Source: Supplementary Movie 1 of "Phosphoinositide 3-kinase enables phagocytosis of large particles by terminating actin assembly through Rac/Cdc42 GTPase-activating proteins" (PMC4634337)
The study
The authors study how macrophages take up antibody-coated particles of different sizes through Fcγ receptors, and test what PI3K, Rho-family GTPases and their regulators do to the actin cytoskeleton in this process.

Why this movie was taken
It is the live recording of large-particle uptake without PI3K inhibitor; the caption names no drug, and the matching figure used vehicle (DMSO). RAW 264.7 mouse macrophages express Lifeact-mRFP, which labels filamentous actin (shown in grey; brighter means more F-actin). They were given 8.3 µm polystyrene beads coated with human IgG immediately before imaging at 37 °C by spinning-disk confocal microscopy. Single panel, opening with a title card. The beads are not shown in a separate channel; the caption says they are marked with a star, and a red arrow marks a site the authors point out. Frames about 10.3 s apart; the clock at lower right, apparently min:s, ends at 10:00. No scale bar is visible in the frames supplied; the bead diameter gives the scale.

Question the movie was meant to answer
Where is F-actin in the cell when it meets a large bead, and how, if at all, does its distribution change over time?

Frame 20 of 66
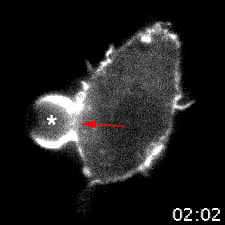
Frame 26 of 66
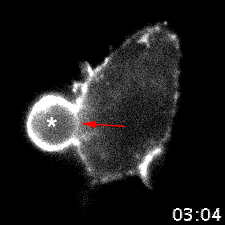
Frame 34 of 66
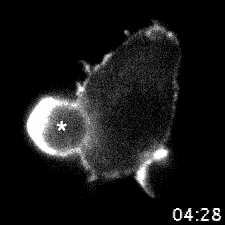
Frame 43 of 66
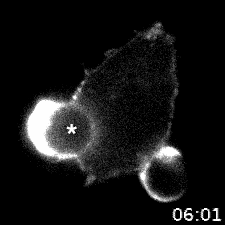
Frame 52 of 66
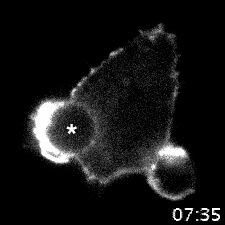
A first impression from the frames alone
Actin fills the space behind the sinking bead while the outer edge stays put. Seen: from about 3:15 the bead moves toward the cell interior, but the cup's outer contour hardly shifts until about 6:12. The space becomes a saturated cap several micrometres thick, and the cleared base bows inward with the bead. A purse-string closing over the bead would be expected to bring the outer contour in with it. Inference: net polymerization against the bead may push it inward into a weakened base, or the bead may be drawn in from below while actin passively fills the space.

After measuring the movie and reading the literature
Actin cap thickens behind one sinking bead
In one macrophage, after the cell's rim met over a large bead, the bead sank about 3 micrometres inward while the outer surface hardly moved along that direction, and the widening gap filled with actin that later disappeared.

This rests on one bead. Of three beads that ended inside cells in the movies opened, one shows the full sequence; two, in cells with forced Tiam1, end with ruffled, patchy outer actin instead. The tests that would establish cause (photobleaching, acute inhibitors, a z-stack, unsaturated exposure) cannot be run here.

When a macrophage swallows a large antibody-coated bead, actin-rich arms climb it and meet at its far side while actin clears at the base. The first reader noticed what follows: the bead sinks, the outer surface does not, and the space between fills with actin. For this bead the pixels bear that out.

In frames 24-44 the bead centre moves about 18 px, roughly 3.2 µm, inward, and the cleared base bows in similarly. Along that axis the drift-corrected outer contour stays within 2 px, if anything moving outward, although it slides sideways about 1 µm. The cap thickens from about 1.2 to 4.6 µm and its near-saturated core widens. Thickening starts near 2:45, as the rim meets in the imaged plane, not at 3:15 when the star label jumps. The 6:12 shift is mostly movement of the whole scene. Retraction of about 1.6 µm follows as the cap dissolves.

A purse-string carrying the contour in with the bead does not describe this phase. Whether actin pushes is untested: with a rigid bead and a still contour, the gap equals the bead's displacement whichever is cause. Cortical tension acting on a cleared base is about as likely, and an out-of-focus side wall is not excluded. Cytosolic signal recovers while the cap dissolves, which fits actin release, but the strong correlation holds only in a window I chose (r = -0.98, frames 45-60); over frames 26-66 r = 0.01, and dimming began before the cap.

With PI3K inhibited the cup never closes, so that movie does not test the cap. The second bead here has not entered by the end.

The source paper reports base clearance and actin persisting at the scission site; its 8 min panel shows the residue, not the thick intermediate or its kinetics. Figs 2-4 and Supplementary Figs 2-6 were not viewed. A 2026 preprint, same cell line and antibody-mediated uptake, describes a post-closure actin cap likely pushing the phagosome inward, and a 2020 review proposed such pushing. What remains is one rigid-bead example with contour and gap kinetics: a new case of a known kind.

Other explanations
1. Bead drawn or propelled inward by cortical tension, actin filling passively: about 40% as the main driver, as likely as push. For: the review PMC7304309 presents tension moving particles without direct pulling; entry is smooth and decelerating. Against: nothing here excludes it; no tension or myosin data.
2. Purse-string contraction pulling the outer contour in with the bead: about 5% as main driver of frames 24-44. Against: the contour does not come in along the axis. A ring acting only at closure is not excluded; PMC8585483 supports myosin II at closure.
3. Out-of-focus side wall or tilting bead makes the cap look thick: about 20% as main cause. For: single plane, early haze over the bead, small early apparent radius, angular inner margin, sideways slide of about 1 µm. Against: outer height stays near 57-60 px through frame 44, and actin behind the sunk bead is visible at lower exposure in Fig. 1a, 8 min.
4. Saturation or blooming: about 5%. Thickening appears at levels 128 and 240, and the base ridge moves independently of clipped pixels.
5. Stage drift: explains most of the 6:12 shift, not frames 24-44, where measured drift is under 1 px.
Rivals 1 and 3 can act together with the best explanation, so these figures need not sum to 100%.

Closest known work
Nearest: PMC13142426 (2026 bioRxiv, opened): RAW 264.7 cells, IgG-mediated uptake, lattice light-sheet; after enclosure F-actin reorganizes into a cap over the bead, with deformations 'likely associated with pushing the newly internalized phagosome toward the cell interior'. Same: cell line, antibody-mediated uptake, timing, cap, pushing proposal. Differs: deformable hydrogel beads; passages read give no outer-contour or gap-filling kinetics. Left as new: those kinetics for one rigid bead.
PMC7304309 (2020 review, opened): actin burst at closure appears to push the phagosome away from the surface in αMβ2 uptake; about 150 Pa normal stress on fully wrapped IgG particles taken to propel the particle inward. It also presents tension-driven entry and suggests base actin clearance may ease internalization.
PMC6946705 (2020, opened): strong indentation and about 150 Pa normal stress on a fully internalized IgG hydrogel particle; fixed cells, no bead tracking.
PMC8585483 (2021, opened): rim actin, Arp2/3 and myosin II forces up to closure; constriction, not a filled distal cap.
PMC6858589 (Jaumouillé 2019, complement-receptor burst): attempted, not in the open collection; known only through the two papers citing it.

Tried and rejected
Stage drift as cause of the gap: rejected for frames 24-44, accepted for most of the 6:12 shift. Repeated frames: none. Pure bleaching as the explanation for cytosolic dimming: rejected for frames 45-60 because signal recovers; LY movie cytosol falls only 60.6 to 43.8. Actin-pool transfer through the whole sequence: not supported, r = 0.01 over frames 26-66, and dimming precedes the cap. Lead-lag test of cap against bead: uninformative because the contour is fixed. Repeat in the Tiam1 movie: only loosely similar. Claim of a contour still in every direction: withdrawn, it slides sideways about 1 µm.

